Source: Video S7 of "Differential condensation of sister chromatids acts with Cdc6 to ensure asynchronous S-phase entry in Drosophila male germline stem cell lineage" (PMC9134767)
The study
The authors follow preexisting (old) and newly made (new) histones through the cell cycle in the Drosophila melanogaster male germline, comparing germline stem cells with their more advanced progeny, spermatogonial cells, and ask how chromatin and cell-cycle progression relate.

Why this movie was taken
It shows a spermatogonial cell, for comparison with a stem cell. Adult testes were dissected and filmed live in culture medium, without drug arrest, on a spinning disc confocal (63x, 29°C). A dual-colour H3 transgene driven by nanos-Gal4 is switched by heat shock: old H3 carries eGFP (green), new H3 carries mCherry (red). Panels, left to right: merge, old H3 alone, new H3 alone (both grey). Dashed orange and yellow outlines were drawn by the authors; what they mark is not stated. The printed clock runs from -40 to 10, probably minutes (unit not printed); 11 frames, so about 5 per frame if evenly spaced. The length of the orange scale bar is not stated for this movie.

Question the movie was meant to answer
How are old and new H3 distributed relative to each other, and how compact is each signal, over time in a spermatogonial cell?

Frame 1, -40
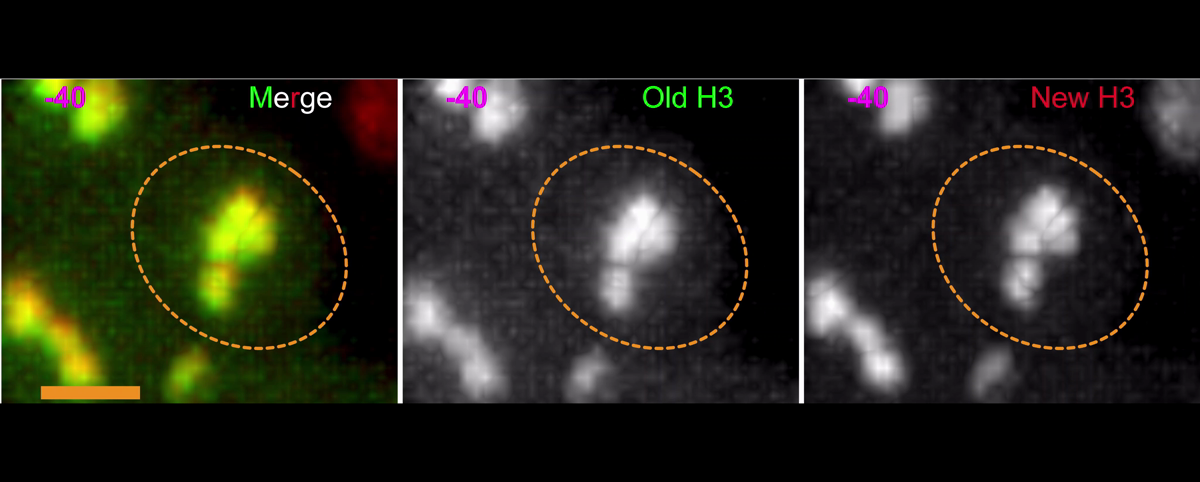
Spermatogonial cells are the transit-amplifying descendants of germline stem cells, dividing synchronously within a cyst before entering meiosis. At each S phase their DNA is wrapped by recycled parental H3 plus H3 made for that round; the heat-shock switch distinguishes these pools, with eGFP on old H3 and mCherry on new H3. Earlier work in this lineage found that stem cells segregate old and new H3 asymmetrically at mitosis, while spermatogonia share them evenly (PMC10174566). This movie asks whether the two pools in a spermatogonial cell stay intermingled and compact together.

The outlined cell already carries both histones on its chromatin, so it has probably passed through at least one S phase since the switch. Its chromatin is already drawn together, filling only about 18% of the authors' outline; in the study's stem-cell movie the round nucleus before mitosis fills 40-50% of its outline and condensed chromosomes about 18%. Prophase or prometaphase is therefore more likely than G2, especially if clock 0 is metaphase, as in similar movies from this lineage (PMC10174566). A large lobed mass joins a smaller one, with narrow seams that may separate chromosomes or arms. Old and new H3 fill the same lobes and look similarly compact; the new-H3-rich fringes follow a small fixed offset between the channels. A neighbouring nucleus shows almost only new H3, so labelling history differs between cells.

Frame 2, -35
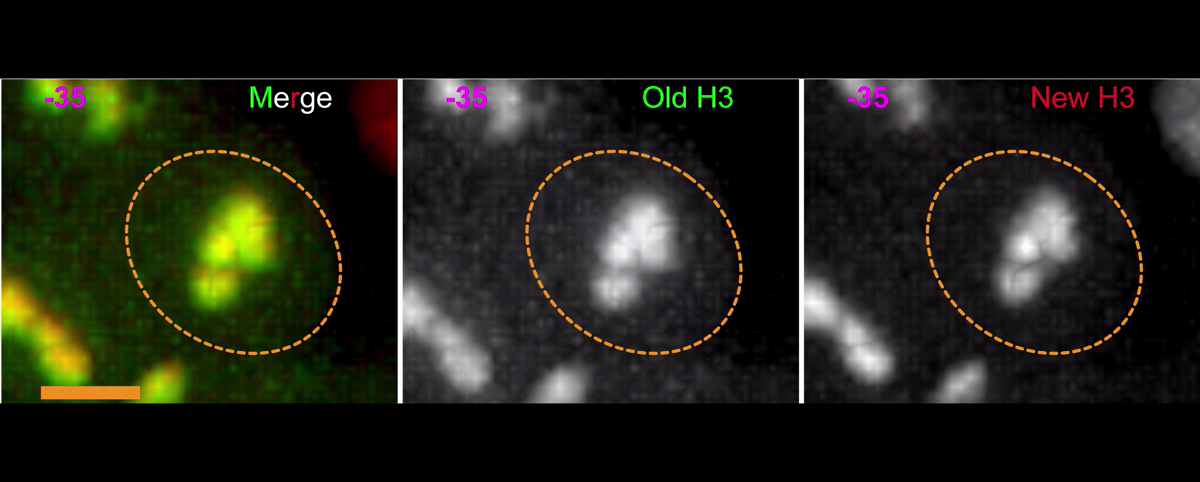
The spermatogonial cell is rearranging its condensed chromatin while keeping old and new H3 together. The smaller lobe now sits closer to the main mass, broader and less sharply set off, and both histones show the same shift. This suggests that whole chromosome regions are moving as units, each carrying both histones, rather than one pool being redistributed. Five minutes is probably too short for much H3 exchange on chromatin, whereas chromosomes can shift or turn that fast; a small rotation or focus change could also contribute, since neighbouring nuclei move too.

New H3 is brightest in a spot beside the junction, where old H3 is also strong, so this may be a denser chromatin region rather than a new-H3 domain. Allowing for the channel offset, the two patterns match closely across the whole mass. Neither pool is clearly more compact. The chromatin is not shrinking further, so this looks like movement of material that is already condensed, with individual chromosomes still unresolved.

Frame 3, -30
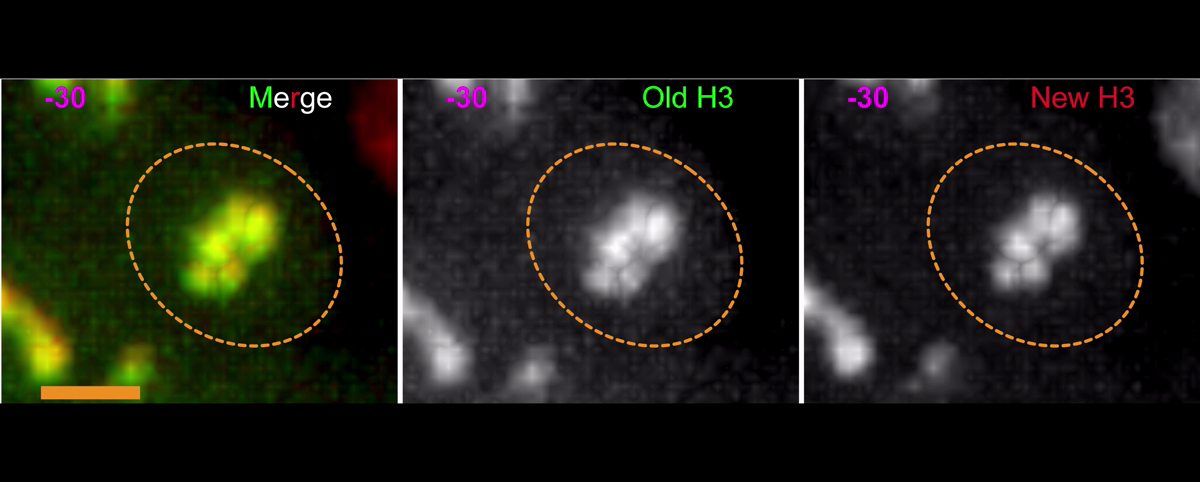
The spermatogonial cell is still reorganising its chromatin, and old and new H3 continue to move together. What was a large mass with one distinct smaller lobe is now a shorter, broader cluster of several knobs divided by fine seams, and the same knobs appear in both histones. The cluster has shortened and widened without losing area, so further condensation is not needed to explain it: already condensed chromosomes or arms sliding past one another, or a turn of the whole set, would do. Neighbouring nuclei have shifted and changed outline too, so some focal change is possible.

New H3 looks slightly more divided, with a dimmer waist between the two ends, while old H3, which has a hazier background, bridges that waist more continuously. The small new-H3-rich patches in the merge lie on the side expected from the channel offset and do not mark separate histone domains. Neither pool is clearly more compact.

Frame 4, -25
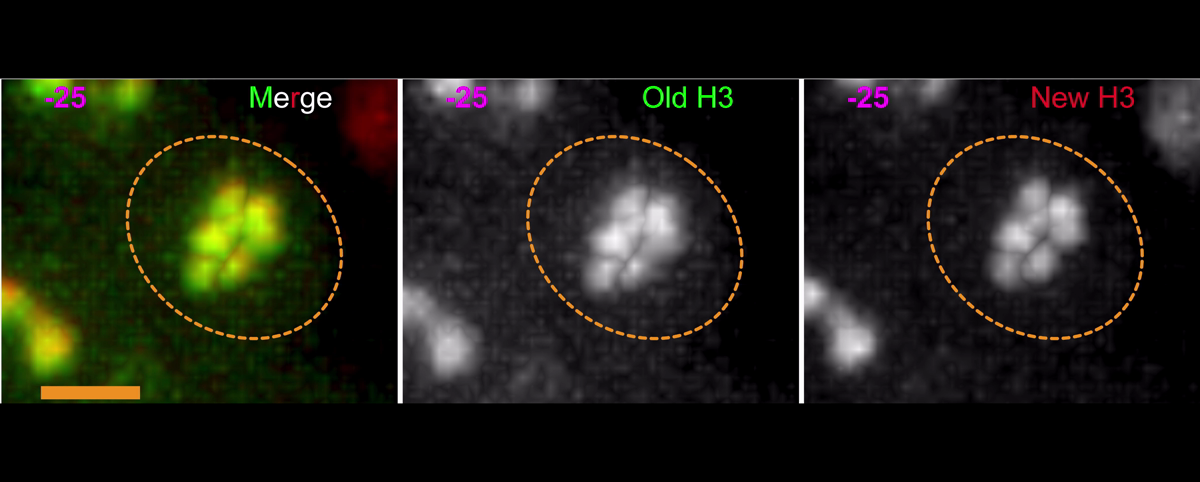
The spermatogonial cell's chromatin is opening into discrete blocks, and old and new H3 open together. About five or six rounded knobs now form one cluster, split by a long seam with shorter cross-seams, and both histones show the same knobs and gaps. The cluster has widened, covering about a quarter more area than at -40, so the visible change is separation of condensed pieces rather than tightening of the whole. Chromosomes or arms moving apart in late prophase or prometaphase would produce this, and a turn of the set or a focus change could also have exposed the seams. The blocks may be single chromosomes, arms or paired homologs, but H3 alone cannot identify them.

The dimmer waist in new H3 has closed as the upper knobs packed against the rest, so it was a passing arrangement rather than a gap in new-H3 incorporation. New H3 outlines the knobs slightly more crisply, but old H3 has a hazier background, so this is weak evidence for different compaction. The new-H3-rich knob edges follow the channel offset, without forming a separate domain.

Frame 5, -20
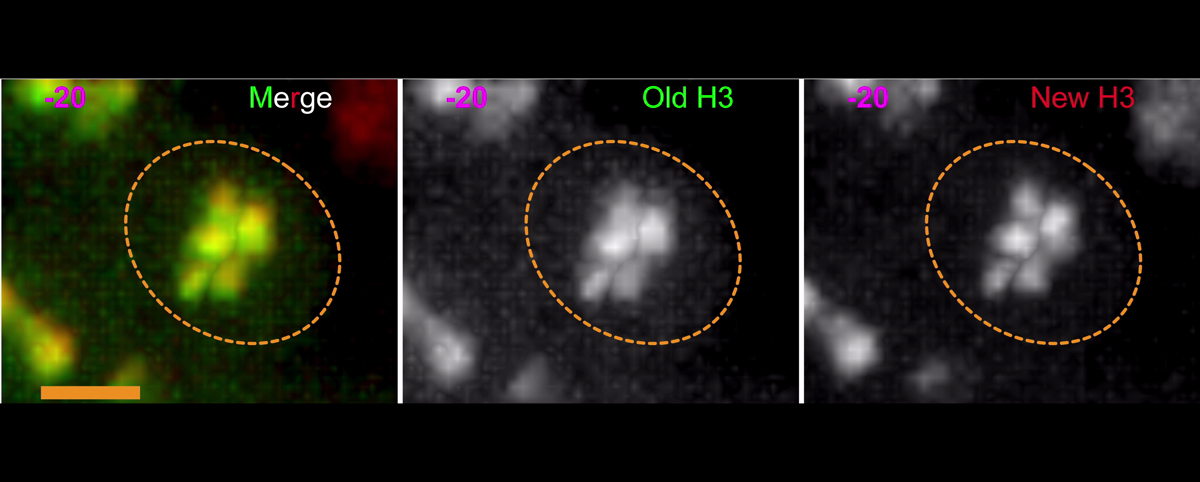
The spermatogonial cell keeps its chromatin in the same blocks while some of them become narrower and more separate, in both histones. The arrangement carries over from -25: an upper knob, a central pair facing each other across the long seam, and a lower pair. The lower two have thinned into short, rod-like pieces, and the upper knob stands out more. This persistence makes a large turn of the chromatin less likely over this interval. The chromatin as a whole covers the same area as before, so individual condensed pieces are probably shifting within a stable cluster. Some focal drift remains possible, since another nucleus has come into view nearby.

Old and new H3 are both brightest in the central pair, as expected if they share the same dense chromatin. New H3 still looks somewhat crisper. The knobs lean toward new H3 on the same side, and neighbouring nuclei lean the same way, so these edges reflect the channel offset rather than separate histone domains.

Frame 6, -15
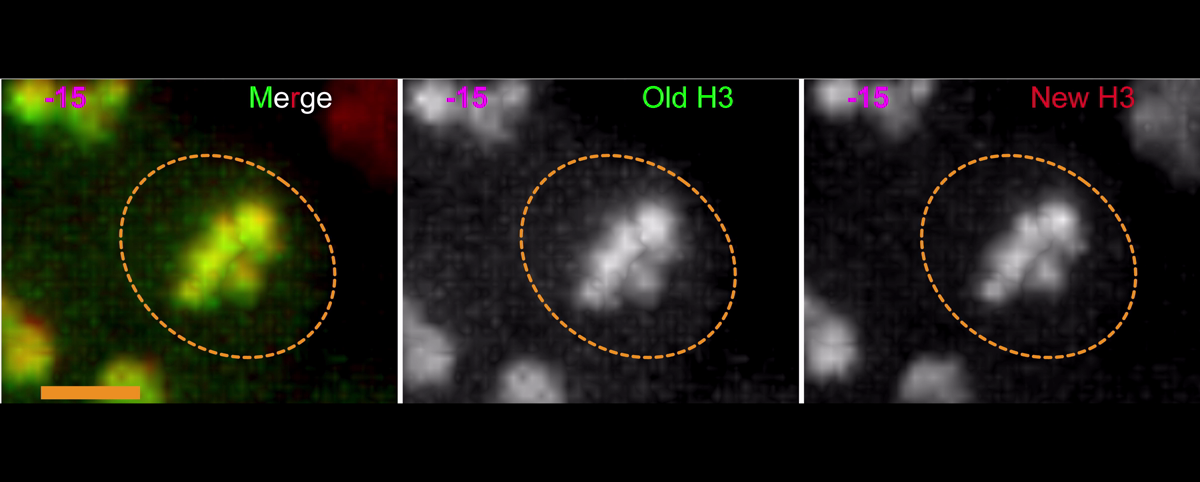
The spermatogonial cell is gathering most of its chromatin blocks into a bar, and old and new H3 make the move together. Most of the knobs now lie end to end in a knobbly, elongated array, the long seam between them has largely closed, and one dimmer knob still sits off its side. The change is modest: the array is about 1.75 times as long as wide, against 1.6 at -20 and 2.0 at -40, and it covers the same area. Condensed chromosomes captured by spindle microtubules and jostling before stable alignment in prometaphase would produce this. With no spindle or envelope marker this is a guess. A tilt of the set could also hide the seam, and neighbouring nuclei have changed in outline and brightness, so some focal drift is likely.

Both histones are bright along the bar and weaker in the side knob, so the two pools still report the same chromatin. Neither pool is clearly more compact, and new H3's slight crispness persists against hazier old H3.

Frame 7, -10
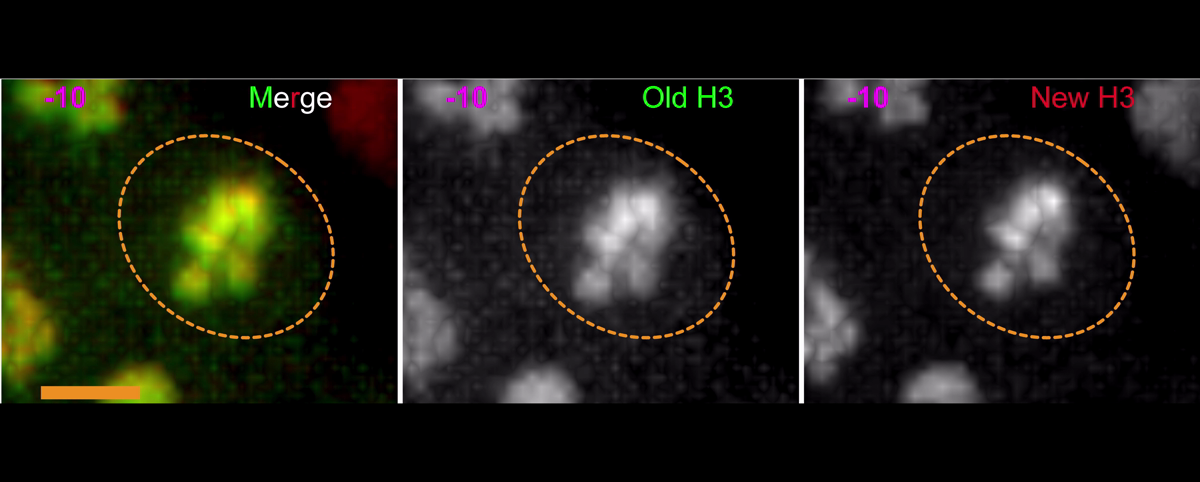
The spermatogonial cell has not held its chromatin in a bar: the array has opened again into separate blocks, and old and new H3 separate together. The long seam has reopened between two arms joined at the top, and the lower end of the former bar is now a nearly detached knob. The lining-up at -15 was therefore a passing arrangement, not the start of a stable metaphase plate. Condensed chromosomes moving individually would look like this, either in late prophase or in prometaphase, where microtubules pull them back and forth before they align. Focal drift could contribute, since a neighbouring nucleus has grown in the plane while another has dimmed.

Both histones are brightest in the upper arms and weaker in the lower knobs, so they still mark the same chromatin. Most knobs lean toward new H3 on the upper side and old H3 on the lower, supporting a small channel offset over separate domains. Neither pool is clearly more compact.

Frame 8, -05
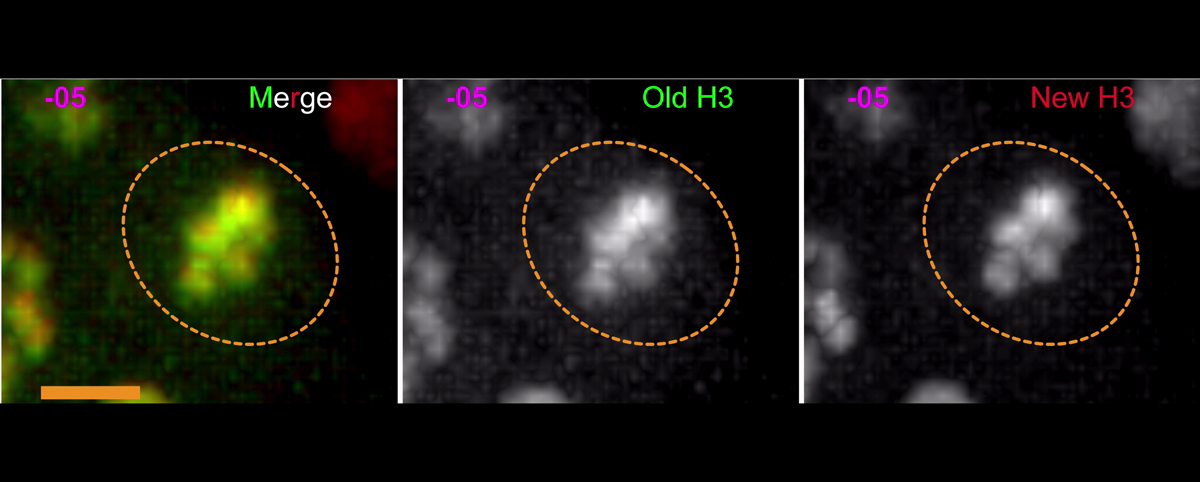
The spermatogonial cell is drawing its chromatin blocks together again, with old and new H3 moving together. The nearly detached lower knob has come back against the cluster and the seam between the two arms has narrowed, leaving a shorter oblique array, about 14% smaller in old-H3 area, with one knob still on its flank. Condensed chromosomes being gathered toward a spindle equator in prometaphase would produce this, but the similar bar at -15 reopened, so it is not yet a convincing metaphase plate.

Both histones peak in the same upper knob. Old H3 runs more continuously along the bar, while new H3 is relatively stronger in the flanking and lower knobs, a small difference that a channel offset or hazier old H3 could explain. Neither pool is clearly more compact.

A neighbouring nucleus now shows narrower, separate blocks. It may be a cyst-mate, since spermatogonia in a cyst divide in step (PMC3592921), but a compact, bar-like neighbour was already present on that side at -40, so condensation need not be starting now, and a change of focal plane could also expose the blocks.

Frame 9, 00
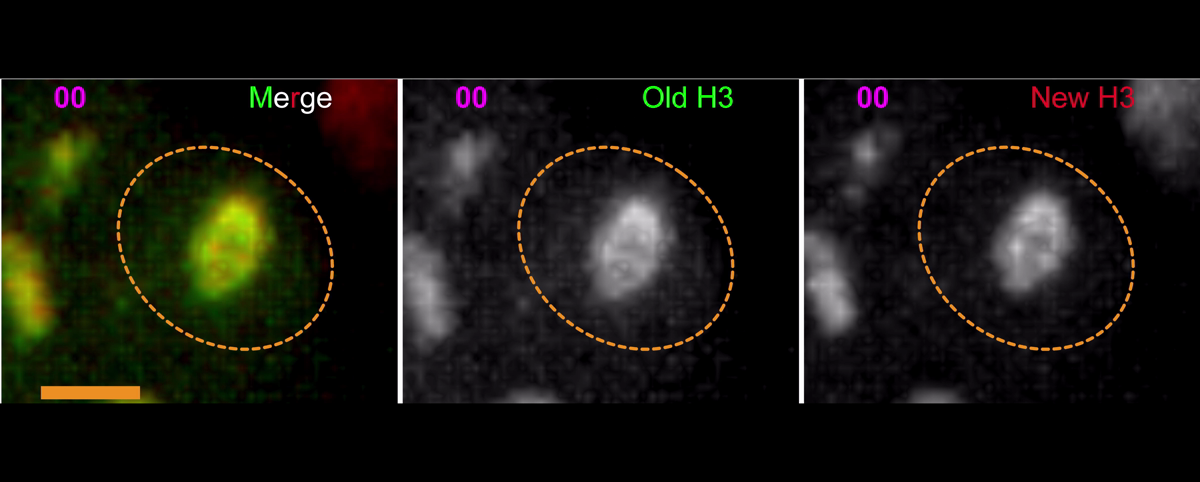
The spermatogonial cell has gathered its chromosomes into one compact oval plate within one interval, with old and new H3 gathering together. The separate knobs and flanking lobe of -05 have merged, and the chromatin covers about a quarter less area than at its widest, at -10. Congression of condensed chromosomes by spindle microtubules would do this, so clock 0 probably marks metaphase, the time zero used in similar movies from this lineage (PMC10174566). Both histones show a brighter zone around a mottled, slightly dimmer interior, as expected of a chromosome ring or rosette seen partly tilted, though one view cannot prove it. The oval lies along much the same direction as the chromatin since -40, so the earlier open clusters and passing bars may already have been prometaphase chromosomes spread about the future equator.

Old and new H3 fill the same plate at similar compactness, with no separate halves; new H3 shows the internal gaps slightly more sharply.

The adjacent nucleus now looks like a smooth bar instead of separate blocks. It could be a cyst-mate in mitosis, but a bar-like neighbour was present at -40 and the view of it has kept changing, so this shows little about timing.

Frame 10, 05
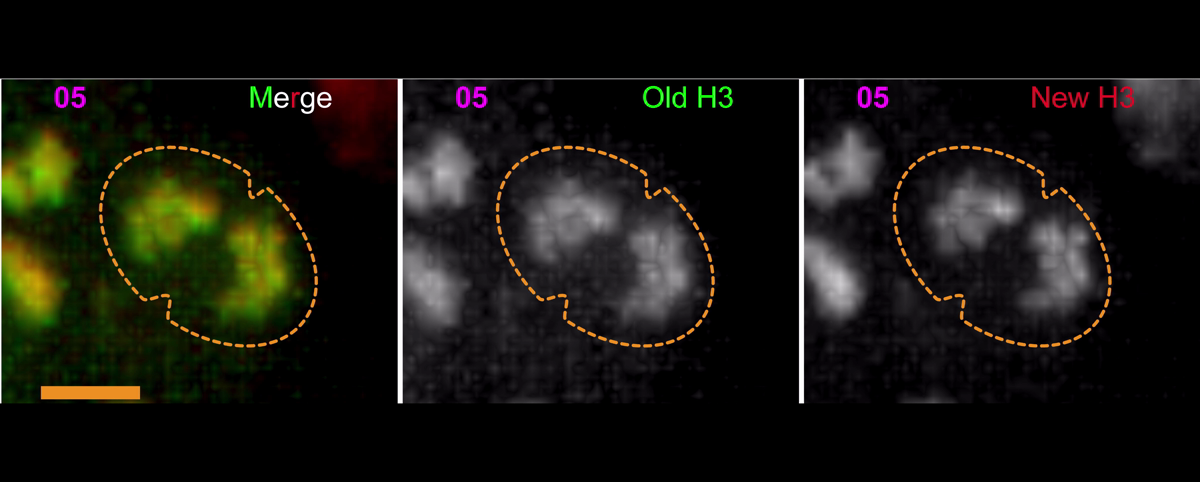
The spermatogonial cell has entered anaphase and sent two chromatin sets toward opposite poles, with old and new H3 going to both. The single plate has become two separate masses, centred about one scale-bar length apart and moved nearly perpendicular to its long axis, so cohesin was probably cleaved and the sister chromatids pulled apart soon after clock 0, which now reads as metaphase. Both masses bend around the clear space between them, as expected when centromeres lead and chromosome arms trail. The authors' outline now pinches between the masses, which suggests a cleavage furrow, though the membrane is unlabelled.

Neither daughter set is clearly richer in old or new H3: in this view each histone divides between them to within about 5%. This fits the even sharing reported in spermatogonia (PMC10174566), although one view cannot measure total inheritance. The new-H3-rich edge on one set has old H3 beside it, consistent with the channel offset. Neither pool is clearly more compact.

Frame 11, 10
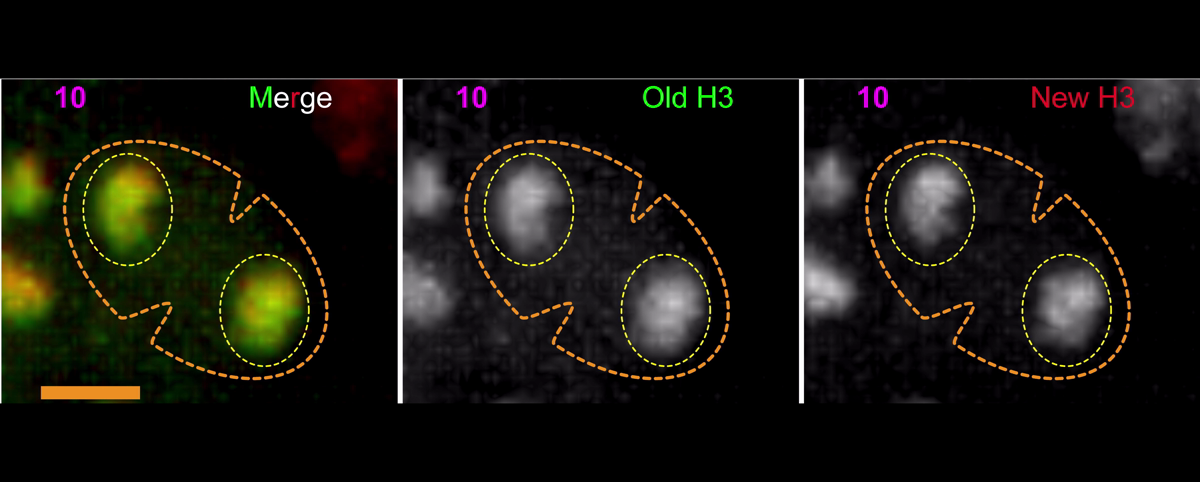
The spermatogonial cell has moved from anaphase into probable telophase, delivering both old and new H3 to each daughter. The chromatin sets now lie about 70% farther apart, nearly two scale-bar lengths, and the cell outline is about a quarter longer, as expected if spindle elongation (anaphase B) pushed the poles apart. Each set has lost its trailing arms and drawn into a compact oval about a fifth smaller, probably as chromosomes cluster and an envelope re-forms; the new yellow outlines probably mark these daughter nuclei. The authors' drawn furrow is deeper but still open. Spermatogonia normally stop short of full abscission and stay joined by a ring canal (PMC3592921), though this movie cannot show that.

Neither daughter is clearly richer in either histone, with each pool split to within about 5%, and the two pools fill similar ovals, with new H3 slightly more mottled. The new-H3-rich edges largely disappear once the same channel offset is allowed for, so they do not mark separate domains. Overall, the two pools stayed largely intermingled and similarly compact from before metaphase to the end of the movie.

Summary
A spermatogonial cell repackages its genome with recycled old H3 and newly made H3, then condenses and divides it. At -40 this cell's chromatin was already compact, covering about 18% of the authors' outline, as condensed chromosomes do in the study's stem-cell movie, whose nucleus before mitosis covers 40-50%. The cell was therefore probably in prophase or prometaphase. From -40 to -10 the chromatin opened from a lobed mass into about five or six knobs and spread by 30-45%, with a brief bar at -15; it drew together again at -05. These were probably movements of condensed chromosomes before stable alignment, although focal drift may contribute. By 00 the chromosomes had gathered into a compact plate, read as metaphase from what followed. By 05 they had split into two bent sets, consistent with anaphase. By 10 the sets lay about 70% farther apart as compact ovals within a longer cell outline drawn with an open furrow, probably telophase. Old and new H3 made each of these moves together. The spindle, nuclear envelope and membrane are unlabelled, so stages rest on chromatin shape.

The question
Old and new H3 stayed largely intermingled and similarly compact in this spermatogonial cell. They shared the same lobes at -40, the same knobs at -25, the same bar at -15 and the same plate at 00, and each divided between the daughters to within about 5% at 05 and 10. The new-H3-rich edges follow a fixed offset between channels, also seen in neighbouring nuclei; allowing for it, the two patterns correlate at 0.95-0.97 up to metaphase and 0.88-0.95 in the daughter sets. At matched thresholds old H3 covers only 5-18% more area than new H3 up to metaphase, and its hazier background may explain that. In the study's stem-cell movie, by contrast, new H3 is spread over about twice the area of old H3 or more near metaphase.

The movie answers the question clearly for large-scale distribution, but only partly for compaction and equal inheritance, because it is one cell in one view at limited resolution.

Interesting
1. Chromatin formed about five or six knobs by -25. These could be single chromosomes, arms or paired homologs. Pairing in spermatogonia seems to depend on the locus: satellite regions are reported paired in the male germline, but Stat92E loosens after the stem-cell stage (PMC9271046). Confidence is low, because one view may hide or merge chromosomes. Chromosome-specific Oligopaint FISH at matched stages would identify them.

2. The chromatin was compact for about 40 minutes before the plate formed, and lay along much the same direction throughout, close to perpendicular to the later division axis. This could be a long prometaphase with chromosomes already near the equator, or condensed chromosomes waiting for envelope breakdown. I am fairly sure of the early compaction, but not of the stage. Imaging labelled tubulin and lamin with H3, in three dimensions at shorter intervals, would test it.

3. One neighbouring nucleus, partly cut off by the field edge, showed almost only new H3 and stayed diffuse throughout, without visible condensation. It may have a different switch or division history, or be out of step because it belongs to another cyst. The signal difference is clear; its meaning is uncertain. Cyst-boundary labelling, no-heat-shock controls and lineage tracking would help.

